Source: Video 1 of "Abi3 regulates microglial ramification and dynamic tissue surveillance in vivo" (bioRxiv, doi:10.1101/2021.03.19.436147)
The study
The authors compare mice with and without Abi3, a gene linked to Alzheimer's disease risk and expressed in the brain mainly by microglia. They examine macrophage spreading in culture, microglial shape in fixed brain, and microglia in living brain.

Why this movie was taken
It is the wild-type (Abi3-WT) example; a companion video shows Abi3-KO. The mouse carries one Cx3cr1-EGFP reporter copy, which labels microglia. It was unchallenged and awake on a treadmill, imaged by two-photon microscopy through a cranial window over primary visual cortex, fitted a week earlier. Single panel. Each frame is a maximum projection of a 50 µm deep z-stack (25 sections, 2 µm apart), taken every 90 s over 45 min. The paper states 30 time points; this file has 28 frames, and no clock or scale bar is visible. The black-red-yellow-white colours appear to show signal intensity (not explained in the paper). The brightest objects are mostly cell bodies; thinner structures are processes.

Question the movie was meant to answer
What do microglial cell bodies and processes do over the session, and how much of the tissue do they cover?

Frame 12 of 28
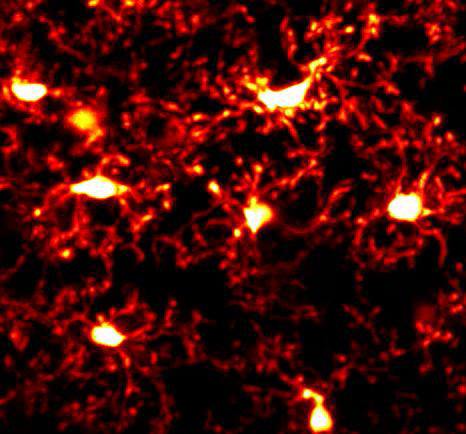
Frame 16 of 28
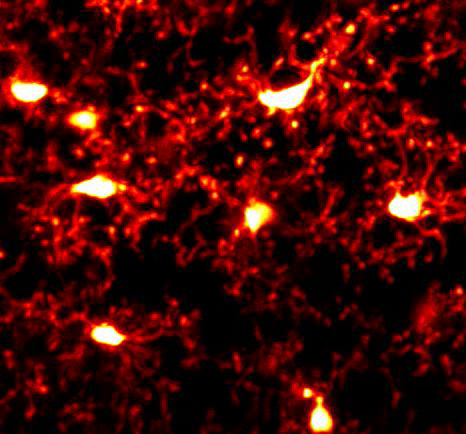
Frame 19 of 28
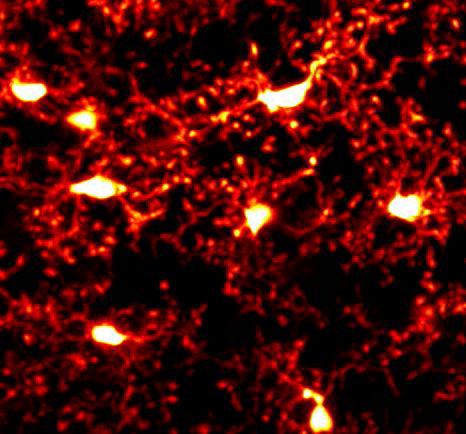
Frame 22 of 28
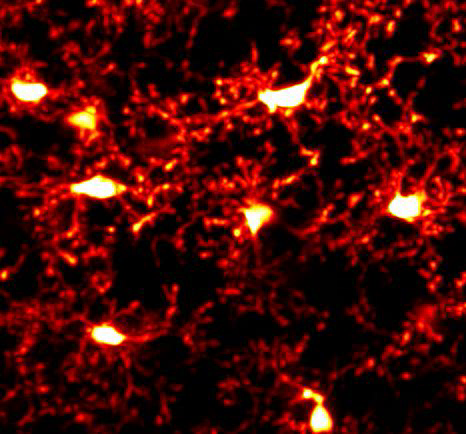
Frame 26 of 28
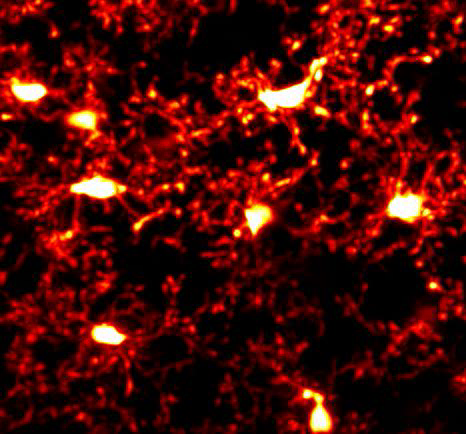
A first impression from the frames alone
A spot left after retraction marks the route along which the process later regrows. Seen: as the underside process shortens (frames 14-15), a round spot remains below the body. It is clear in frames 15-17 and again in 19-20 at about the same place, and the rebuilt process in frames 21-23 passes close to it. Inference: the cell may keep a stub, or a segment running through depth, that seeds regrowth. Repeated sampling would then come from leftover cytoskeleton and not from a fresh decision to return. The spot could instead be an unrelated branch seen end-on.

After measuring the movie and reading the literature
A lingering microglial spot, regrowth seed not shown
A bright dot beside one microglial cell really stays put for about 16 minutes and a process later runs through it, but in this single event the dot appeared while the older process was still bright, and that process's faint shaft was still visible in most frames, so regrowth from a leftover is not shown.

The tests that would decide this cannot be run: following the spot through raw z-planes, and a cytoskeleton reporter. A population test for seeding could be run but has weak power. What follows concerns one event in one cell.

Microglia constantly lengthen and shorten fine processes. The first reader saw a round spot remain under the curved cell after a process shortened, and proposed that it marked or seeded regrowth.

The spot is real. A maximum lies within about 2 px of (294,124) in 11 of 12 frames from 14 to 25, and drift is a fraction of a pixel in nearly all of them. In frames 20-23 the proximal process runs through it.

The order of events argues against a leftover. In frame 14 the spot appears as a separate maximum while the old process is brighter than in frame 12. A shaft peak remains at the same distal coordinates in 7 of 8 frames from 15 to 22, frame 16 being soft. The distal link then closes by a bright piece shifting towards the cell. Earlier, the same route faded almost completely at frame 7 and was back by frame 10 without a bright round spot at the site.

Several measurements cut the other way. A stricter ridge detector finds the shaft in only 5 of those 8 frames. The shaft did dim by half between frames 14 and 19. The spot is less than one spot width from the old axis, and a ridge already lay within 3 px of it in frames 12-13, so it could be a remnant. During the earlier fade another bright spot lay some 20 px away.

Persistent spots are common: 57 sites here and 41 in the knockout movie. A process passes both before and after in 26 of 39 and 15 of 24 usable sites, well above chance. Spots therefore sit on lasting routes, as beads on a process would; this does not show that they cause regrowth. Places that lost a process did not regain one significantly more often when a spot remained: WT 0.360 versus 0.384, KO 0.486 versus 0.391, the latter leaning towards seeding. A modest effect is not excluded.

The likeliest reading, by inference, is a bulb or depth-running neighbour on or beside a shaft that dims and re-brightens. A side branch taking over as base is possible. Mechanism is untested.

The source paper reports only area surveyed and says processes form, retract and re-form; Figs 1 and 2 show other experiments. The nearest paper opened, PMC4717304, describes retraction, extension and bulbous endings. Nothing new is established.

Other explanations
1. Side branch that becomes the proximal base (about 20%). FOR: row-peak moves from x=288-289 (frames 12-13) to 293-294 (frames 20-25). AGAINST: could be two overlapping processes; distal shaft unchanged.
2. Residual stub seeding regrowth (about 8%). FOR: process runs through the spot; a ridge was within 3 px in frames 12-13, so the spot could be a remnant of it; most persistent sites have ridges before and after; KO difference leans positive. AGAINST: spot present before dimming; shaft not shown to be lost; distal link does not grow outward from it; on the same route an almost complete fade at frame 7 (47-69 at y=128-136) was followed by re-formation in frames 8-10 with no bright round spot at the site, though a bright spot did lie about 20-25 px to the left then, near x=270 (a check images); 0 of 2 movies significant.
3. Another cell's process crossing in depth (about 6%). FOR: dense arbor, projection. AGAINST: faint signal to the soma underside, which projection could fake.
4. Drift, focus or duplicated frames as sole cause (about 1%). AGAINST: sub-pixel drift, consecutive frames all differ. Softness in frame 16 does exaggerate the loss.

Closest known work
Nearest: PMC4717304 (passages read), review: cortical microglia extend and retract at about 1.47 µm/min; bulbous endings. Same: retraction, extension, bulbs. Differs: no regrowth from a leftover spot in the passages read.
PMC5783715 (passages read): continual extension and retraction in all directions, two-photon, with a surveillance index. Differs: total pixels, not return to a site.
PMC6513965 (passages read): turnover of primary processes in awake mice over 30 min. Differs: no regrowth site.
PMC10746140 (passages read): awake gross morphology largely unchanged over 30 min with motile ends, in line with a persisting shaft.
PMC13137944 (passages read): thicker processes hold actin and microtubules as a stable backbone. Relevant to mechanism only.
Left as new: nothing established; the possible base switch (see novel case) is untested.

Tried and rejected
Kymograph used. Minimum-cost path soma-spot failed (invalid values); discarded. Time-direction tests: ridges near round spots similar in future and past (WT lag 1 0.735 vs 0.721; KO 0.866 vs 0.838). Isolated-spot test: spots exceed controls in both directions (WT future 0.285 vs 0.241; KO 0.315 vs 0.203), slightly more in the past (WT 0.320, KO 0.339); planted control barely moved it, so not used as a negative. Residual-spot test: planted seeds at 10-40% undetected in WT; only 40% clear in KO. Site test: after-only 6 of 39 WT (chance 0.15), before-only 3 of 39; KO 4 and 3 of 24 (chance 0.09, 0.11): no clear time direction. First version's claim that the process did not occupy the site was dropped. No pixel size, so no µm values.

